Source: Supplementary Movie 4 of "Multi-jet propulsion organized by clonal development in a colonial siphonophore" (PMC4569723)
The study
The authors film colonies of the physonect siphonophore Nanomia bijuga, hand-collected at Friday Harbor, and measure how the individual jet-producing members (nectophores) move the whole colony. Nectophores are genetically identical and bud one after another near the float (pneumatophore) at the anterior end, so the youngest lie there. They form a planar array on both sides of a central axis; this part is the nectosome. Behind it trails the siphosome, with the feeding and reproductive members.

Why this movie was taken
To make the water motion around a freely swimming, untreated colony visible. Filtered seawater was seeded with 10 µm hollow glass beads (bright specks) and lit by a laser sheet less than 1 mm thick (535 nm), perpendicular to the camera view. Bright colony outlines are scattered light; there is no fluorescent marker. Single greyscale view. Such recordings were made at 1,000 frames per second with 1/1,000 s shutter; the playback interval is not stated. No scale bar or clock; nectosomes were under 2 cm long.

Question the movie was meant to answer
When and how do the nectophores contract, and where does the water around each one go as the colony swims?

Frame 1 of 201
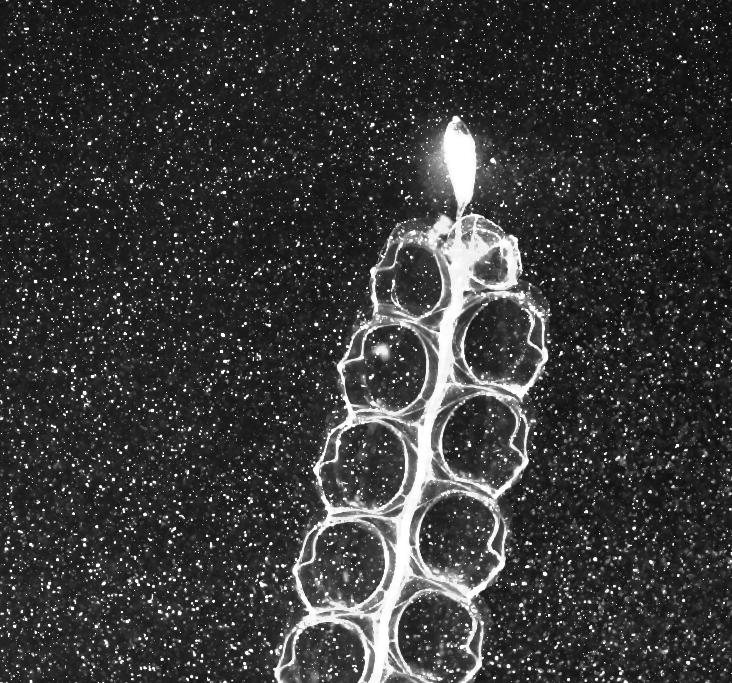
This *Nanomia* colony swims with a row of cloned jet engines. Each nectophore is a small medusa-like bell on a shared stem, its cavity lined by a thin sheet of subumbrellar muscle. In hydromedusan-type bells generally, this striated muscle contracts to squeeze water out through an opening narrowed by a muscular flap, the velum. The elastic mesoglea then recoils and the cavity refills. Nerves in the stem can recruit many nectophores together, as known from other work on *Nanomia*.

The gas-filled pneumatophore marks the anterior end, scattering light strongly. Just behind it, the smallest, still-crowded nectophore is a young member near the budding zone, while older ones reach full size farther back along both sides of the stem. The siphosome lies out of view.

The nectophores appear relaxed and full: the developed cavities are wide and rounded, their inner walls lie close to the stem and neighbours, and beads inside show that they hold seawater. Their outer margins, where the openings probably lie, face away from the stem. No jet streaks the surrounding beads, though one frame cannot show slow flow. The movie can now test whether bells fire together or in sequence, whether young and old members aim their jets differently, and where refill water comes from.

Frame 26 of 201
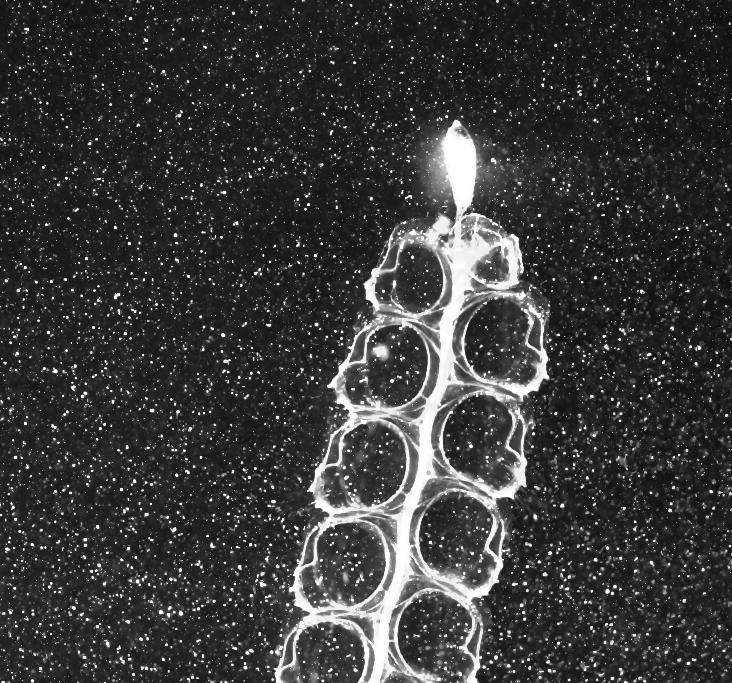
The colony is starting a swimming contraction, and nectophores on both sides of the stem join in almost together. In each developed bell, the subumbrellar muscle is probably beginning to tighten and raise the pressure inside. The rim and velum change first: the flat outer margin pushes out into small pointed lips at its rear corner, while the outer cavity wall begins to fold inward. This is probably shaping rather than passive yielding, because in the related *Nanomia septata* radial muscle in the lower velum contracts during forward swimming, so the upper rim bulges and the nozzle points backward (PMC13327542). The openings therefore sit at the outer rear corners, so the earlier "facing away from the stem" needs refining: they also point backward.

The middle bells change first, and the fully grown bells farthest back lag slightly. Such near-synchrony fits one signal conducted along the stem, although the nerves cannot be seen. The small, crowded bell by the float barely changes.

Most cavities are still nearly full and the colony has not advanced. Beads are only beginning to streak beside a few openings, so this is the pressurising phase, just before strong jetting.

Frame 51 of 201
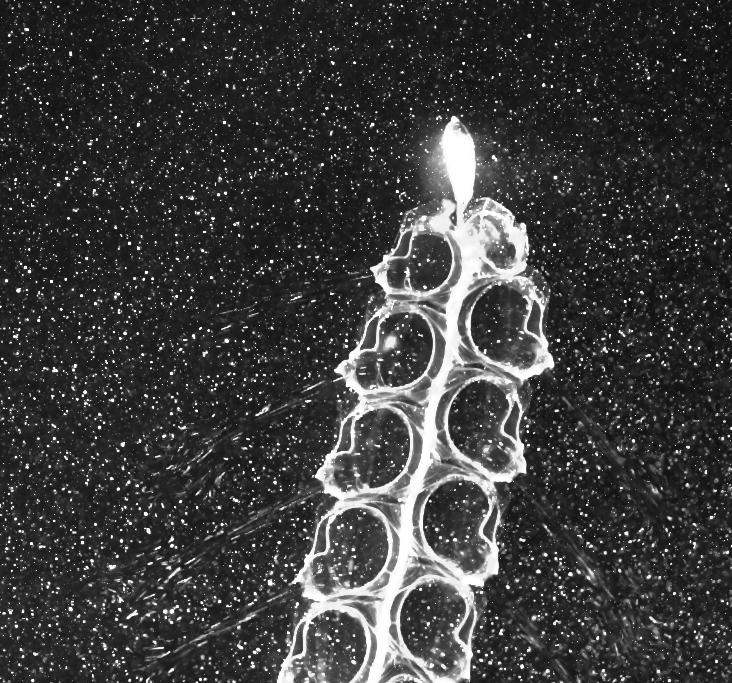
The nectophores are now in power stroke, and the colony is starting to move forward. Subumbrellar muscle is presumably squeezing each cavity: outer walls fold deeper while the inner walls facing the stem stay nearly still, so most middle cavities have lost about a tenth to a sixth of their width, and beads streak toward the pointed openings. Each narrow opening, probably shaped by the velum, turns a modest volume loss into a thin, fast jet.

Jetting begins in the third pair behind the float, then spreads to bells ahead and behind within about ten frames. The young front bell across the stem from the smallest one joins in the course of this spread, not after it. That order fits shared excitation with small local delays better than a simple wave from either end. The smallest bell deforms but shows no jet in the light sheet.

Older bells on both sides jet obliquely backward, so their sideways forces should largely cancel while rearward momentum gives thrust. The young front bell jets more sideways, giving less thrust but potentially more turning leverage, the role reported for newly budded apical nectophores in this species (PMC6784285). The nectosome advances more than the float, closing up on it, probably as the slender connection yields to the push.

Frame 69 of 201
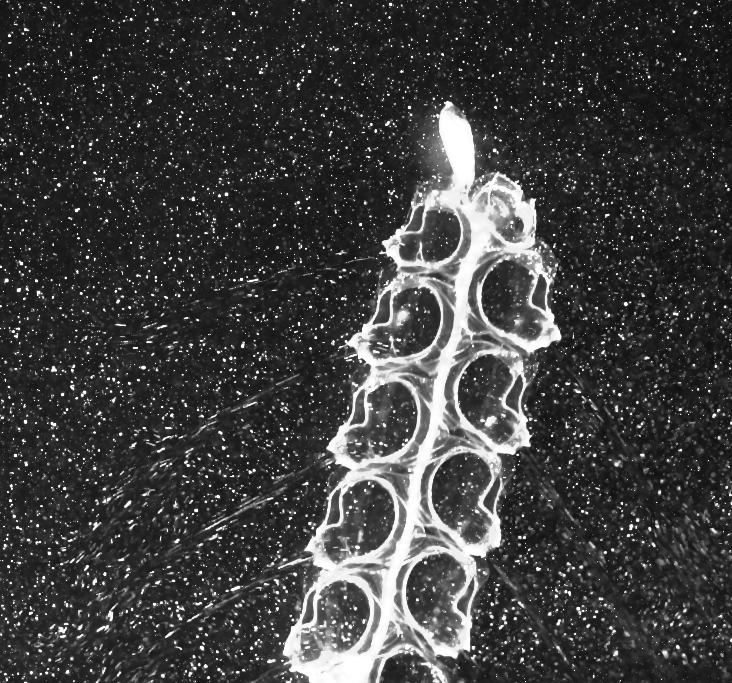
The developed nectophores are still in their power stroke, and their thrust is accelerating the nectosome, which now moves almost twice as fast as at the last note. Their cavities shrink gradually, most now to about four fifths of their starting width. The outer-wall fold deepens most clearly in the rear bells opposite the young jetting bell, while the pointed openings stay narrow. Subumbrellar muscle is probably still shortening, and no bell is clearly refilling.

The older bells' jets remain thin near the openings, then broaden into slower, disordered bead motion farther out, probably as they drag in surrounding water and lose speed. They still aim obliquely backward. The young front bell's jet has lengthened but stays more sideways, so it should push the front of the colony away from its own side. The nectosome does drift that way but has tilted by less than one degree, so any steering is barely expressed yet, and jets on the opposite side may be under-sampled by the thin sheet.

The float's tip advances only about half as far and tips back toward the young jetting bell's side. It is probably being pushed passively through its flexible stalk, held back by drag and inertia.

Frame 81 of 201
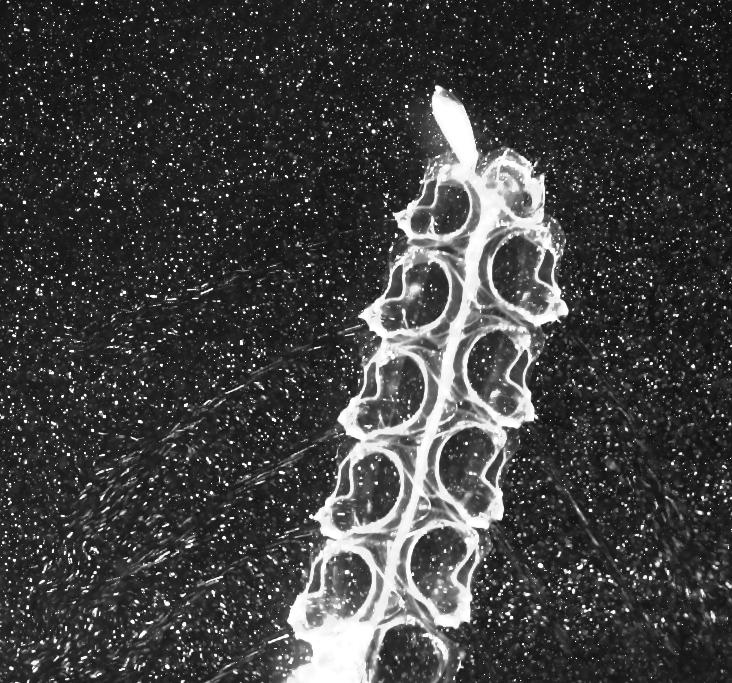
All the developed nectophores, including the young front bell, go on squeezing, and the colony is still accelerating. The young bell's last fast beads travel away sideways and leave no streak at its opening, but its cavity keeps narrowing, so its jet has more likely slipped out of the thin light sheet than ended. Even so, its visible contribution to the side flow is smaller than before.

Beads still streak from several older openings on the same side. In the developed bells the outer-wall folds deepen, leaving most cavities about seven tenths of their starting width, so subumbrellar muscle is probably still shortening. Across the stem, jet streaks become patchier close to the bells; because those cavities are narrowing at least as fast as before, loss from the light sheet explains this better than weakening flow.

The nectosome advances about a quarter faster than at the last note and has begun to turn, its front swinging about one degree away from the young bell's side. The float still lags and tips farther back, consistent with passive bending of its stalk.

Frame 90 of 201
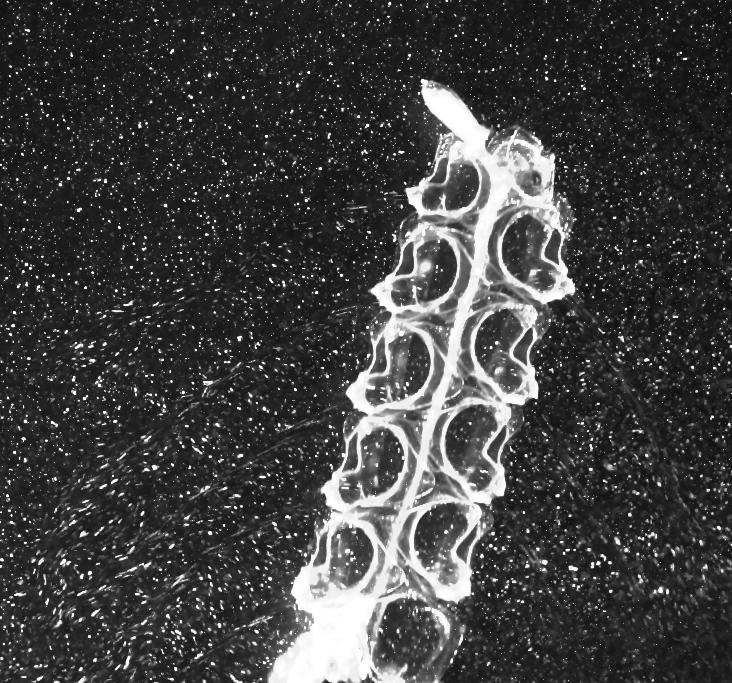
The nectophores are in the middle of a long power stroke, not at its end. Cavities on both sides narrow as fast as at any time so far, most to about two thirds of their starting width, and the colony is still speeding up, so water must still be leaving. The streaks joining openings to the wake nevertheless fade on both sides. The jets are probably leaving the light sheet: they are reported to be only 1-2 mm wide (PMC6784285), and the sheet is thinner still. Water expelled earlier spreads into broader, curling bands.

Inside several bells the beads make distinct short streaks directed toward the openings, so this is outflow rather than refill. The young bell also has new streaks beside its opening while its cavity shrinks further, which fits continuing ejection seen again as the sheet catches its jet.

The nectosome's front swings about another degree away from that bell's side. The float's base is carried forward while its tip barely advances and swings toward the young bell, as expected if drag bends a flexible stalk.

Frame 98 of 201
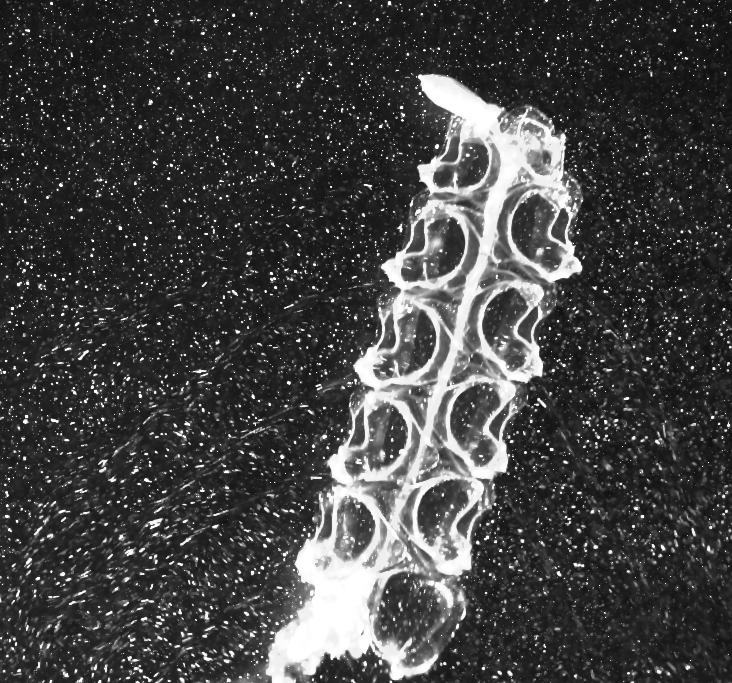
The nectophores are still ejecting, and the colony is still gaining speed. Thin bead streaks lead away from middle and rear openings on the young jetting bell's side, with a fainter one across the stem. Outer-wall folds deepen in every developed bell, most cavities now being under two thirds of their starting width, so the subumbrellar muscle is probably shortening actively rather than holding tension. Elastic recoil has not begun. The young bell's faint streaks disappear again while its cavity keeps narrowing, so its outflow probably continues outside the light sheet.

The rearmost bell, now more fully in view, looks wide and only slightly deformed. It may have been recruited late or weakly, or the sheet may cut it at another angle.

The colony's front still swings away from the young bell, by little more than a degree since the last note. The float now lies strongly across the stem because its base moves while its tip lags, as expected for passive bending.

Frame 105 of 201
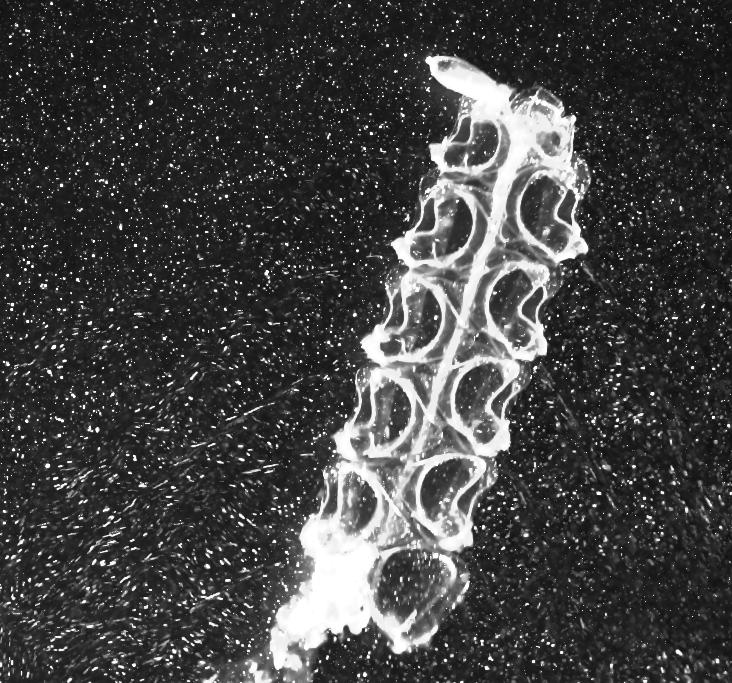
The nectophores go on squeezing at an almost undiminished rate, most cavities now being a little over half their starting width, and the colony still accelerates slightly. On the young jetting bell's side, the bead streaks that led to the middle and rear openings break away and travel outward. Across the stem, thin streaks become clearer, including a fresh one beside the foremost fully developed bell. Because bells on both sides narrow alike, this exchange of visible jets probably reflects a small roll of the colony through the light sheet, not one side finishing before the other. Beads inside several cavities still move toward the openings, as expected for outflow, and no cavity widens.

The front still swings away from the young bell, which shows no new jet in the sheet although its cavity continues to narrow. Some turning force may therefore still come from it. The float's tip now keeps pace with its base and its lean stays nearly constant, as expected if its bent stalk has become taut enough to tow it.

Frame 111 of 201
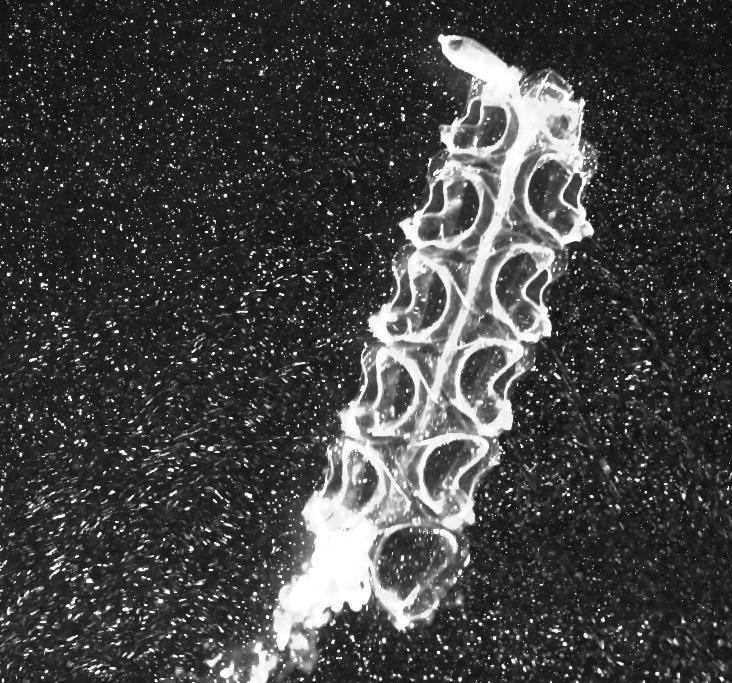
The developed nectophores still narrow on both sides, and the colony is still gaining a little speed, so the power stroke continues although its jets are hard to see. Across the stem, the bead streak beside the foremost fully developed bell detaches and drifts outward without a clear replacement, and streaks beside the bells behind it break up. On the other side expelled water keeps moving as a broad, disordered wake. Since the cavities lose width as fast as before, the remaining jets probably miss the thin sheet.

Refilling has not begun. In the young jetting bell and the one behind it, the small compartment just inside the opening looks slightly rounder, perhaps as the velum is drawn into shape, but the main cavities keep shrinking and their outer folds deepen. The rearmost bell, wide until now, begins to fold inward at its outer wall, so it may be joining the contraction late.

The front swings about another degree away from the young bell. The float's tip now moves forward a little faster than its base, as if the bent stalk is starting to straighten.

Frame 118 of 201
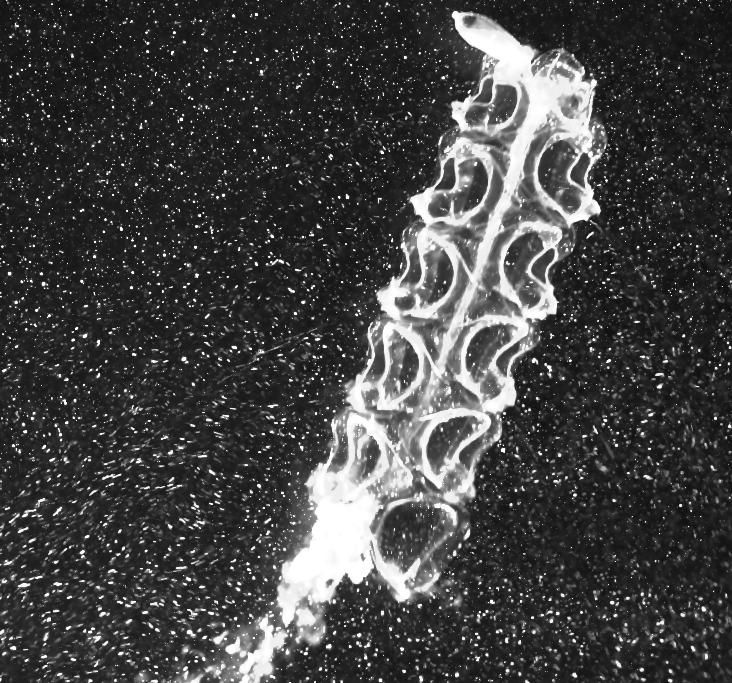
The nectophores are still contracting, and the colony has not begun to slow: its speed edges up again although little jetting is visible. A passive body would lose speed to drag, so thrust must still be acting. Outer-wall folds deepen on both sides and most cavities are now about half their starting width. Beads inside the middle bells drift toward the openings, which again fits outflow, with the jets mostly outside the light sheet.

On the young jetting bell's side, a thin bead streak lines up with the opening of a middle bell but stops short of it. Given the continuing squeeze, this could be part of a jet crossing the sheet obliquely or the tail of an older one. Across the stem, the wake streaks fade. Directly behind the rear bell, by contrast, water is dragged forward after the colony, so the rearward jets at the flanks and the forward drag wake occupy different places.

The front still swings away from the young bell while the rear moves almost straight ahead. Float tip and base advance about equally and its lean holds, so the straightening I suggested earlier has not continued.

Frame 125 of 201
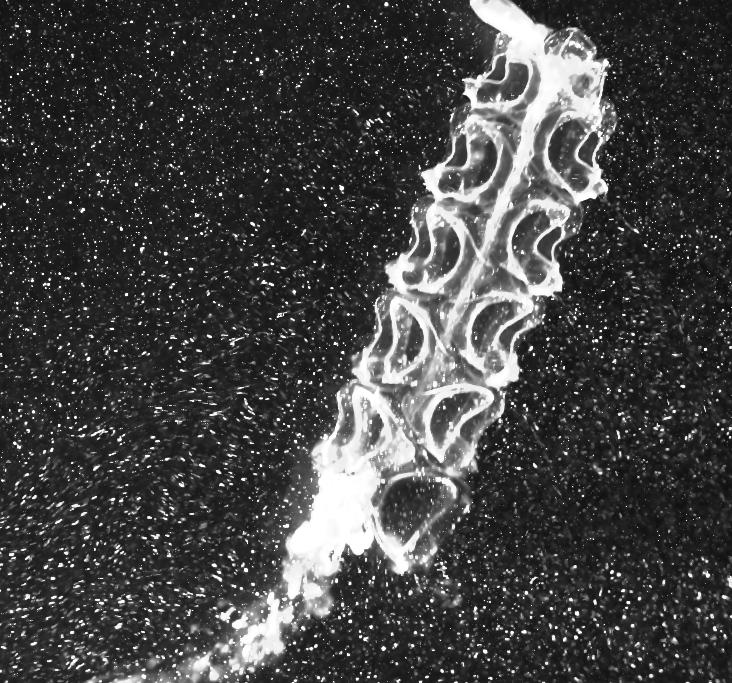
The colony reaches a plateau of speed while its nectophores still squeeze, so thrust and drag are now roughly in balance. Outer-wall folds deepen on both sides and cavities keep losing width, most being below half of their starting value, which argues against muscle merely holding off recoil. The thin streak that pointed to a middle opening on the young bell's side breaks up without replacement; with the cavities still shrinking, that tells us more about where the light sheet cuts the flow than about the end of ejection. Expelled water on that side keeps moving as a broad, curving wake.

The whole nectosome advances, and its front swings away from the young bell about one and a half degrees, a little faster than before, while its rear moves almost straight forward. A turn that speeds up needs a continuing torque, so momentum left from an early jet cannot explain it alone. More of the trailing siphosome is drawn into view, curving toward the young bell's side; its drag on the rear of the nectosome could turn the front the way it is going. The float's tip leaves the view, so its stalk can no longer be followed fully.

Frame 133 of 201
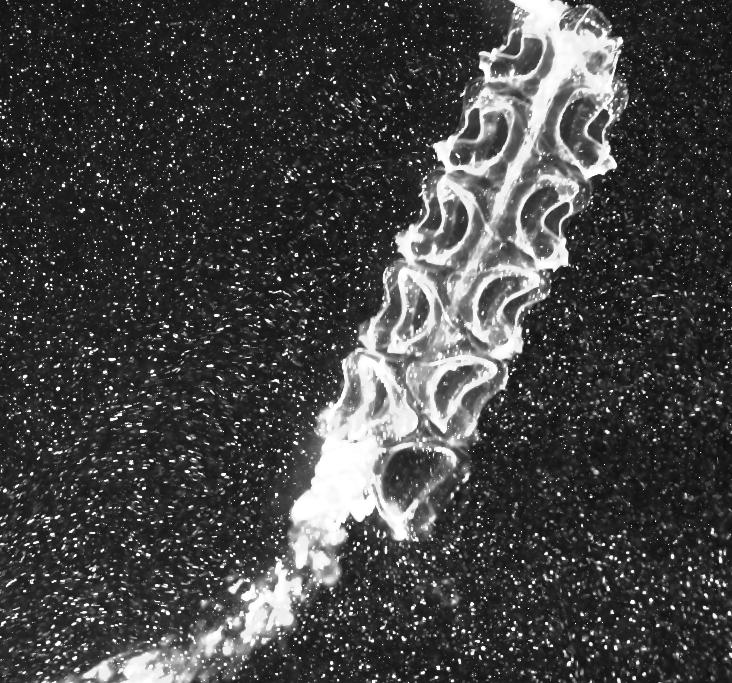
The nectophores are completing their squeeze, and the colony has stopped accelerating. Cavities on both sides narrow further, but more slowly than before in the middle bells, which are now about two fifths of their starting width. The folded rear bell just ahead of the rearmost one is still closing quickly: its inner wall draws away from the stem and its outer fold deepens. Subumbrellar muscle is probably still shortening there. No clear jet matches this loss, but neither did one match the earlier narrowing that accompanied acceleration, so a missing jet in the thin sheet is weak evidence against a squeeze. A slight roll of the colony may add to the change in outline. Elastic recoil has not visibly begun.

The nectosome holds nearly its top speed, its front still swinging away from the young jetting bell while its rear goes nearly straight ahead. The turn keeps its pace without visible jetting from that bell, so another torque, such as drag from the curved siphosome or sideways flow against the angled nectosome, is probably helping. On that bell's side, the expelled water keeps circulating in broad curves. The siphosome is towed along behind, still curved.

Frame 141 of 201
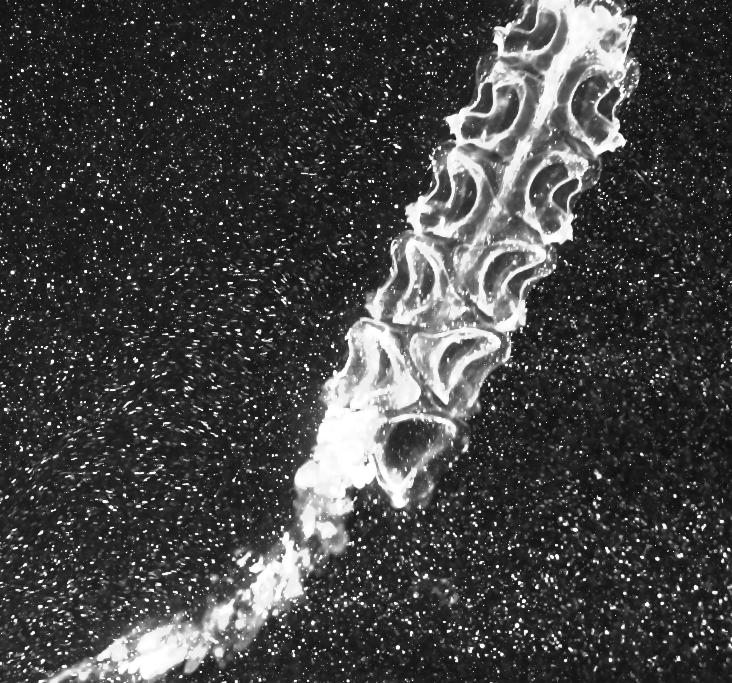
The contraction is reaching its end, bell by bell, and the colony begins to lose a little speed. The third bell across the stem from the young jetting bell's side, one of the first pair to jet, has stopped narrowing, and its neighbours have nearly stopped at about two fifths of their starting width or less. The folded rear bell just ahead of the rearmost one still narrows, its inner wall standing farther from the stem. It probably finishes later than the middle bells, though a changed cut by the light sheet may exaggerate this. The rearmost bell is no longer round: its outer wall has moved steadily inward, which suggests a late contraction, with the same caution.

The front still swings away from the young bell's side, with no fresh jet there, at about the same rate as in the last note. In the same authors' recording of a turn driven by one apical bell, rotation slows several-fold as that bell finishes contracting, so momentum alone should not sustain this turn. Drag from the curved siphosome or sideways flow against the tilted nectosome could. Expelled water on the young bell's side still curls but slows and falls behind, as expected when viscosity and mixing dissipate the wake.

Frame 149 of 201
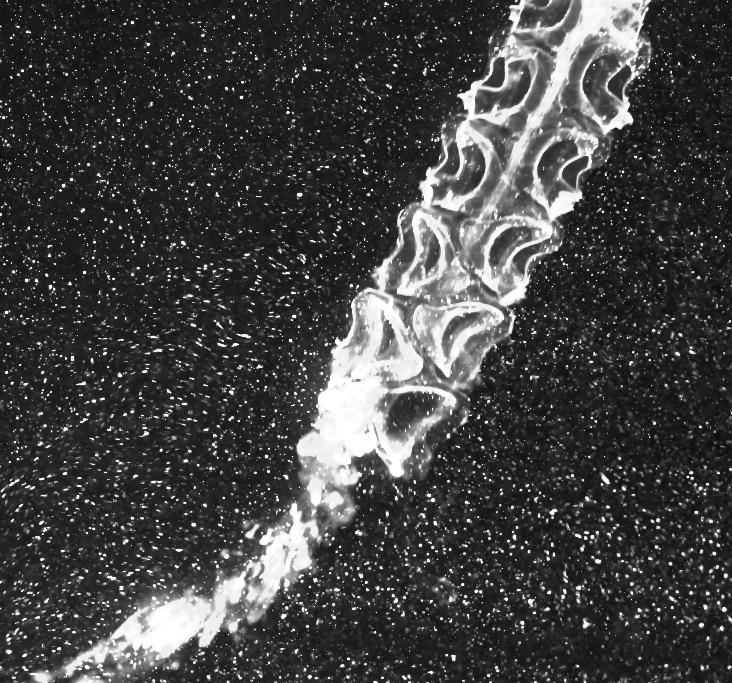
The nectophores are turning over from squeeze to recoil. In most middle bells, on both sides, the cavity passes its narrowest point, at about a third to two fifths of its starting width, and the third bell across the stem from the young jetting bell's side has already begun to widen. Subumbrellar tension is probably falling just below the elastic recoil of the mesoglea. Beads inside the middle bells have lost their drift toward the openings, as expected when outflow ceases.

The rear bells lag. The folded bell ahead of the rearmost one is still closing, and the rearmost cavity keeps shrinking as its outer wall becomes sharper and straighter. A later end to contraction would explain both, although the light sheet may also be cutting these bells at a new level.

The colony now glides and slows gently. Its front still moves obliquely away from the young jetting bell's side while the rear goes nearly straight ahead, so the nectosome lies more and more across its own path. The siphosome follows in its curve, and the shed wake beside it still circulates in broad, weakening arcs.

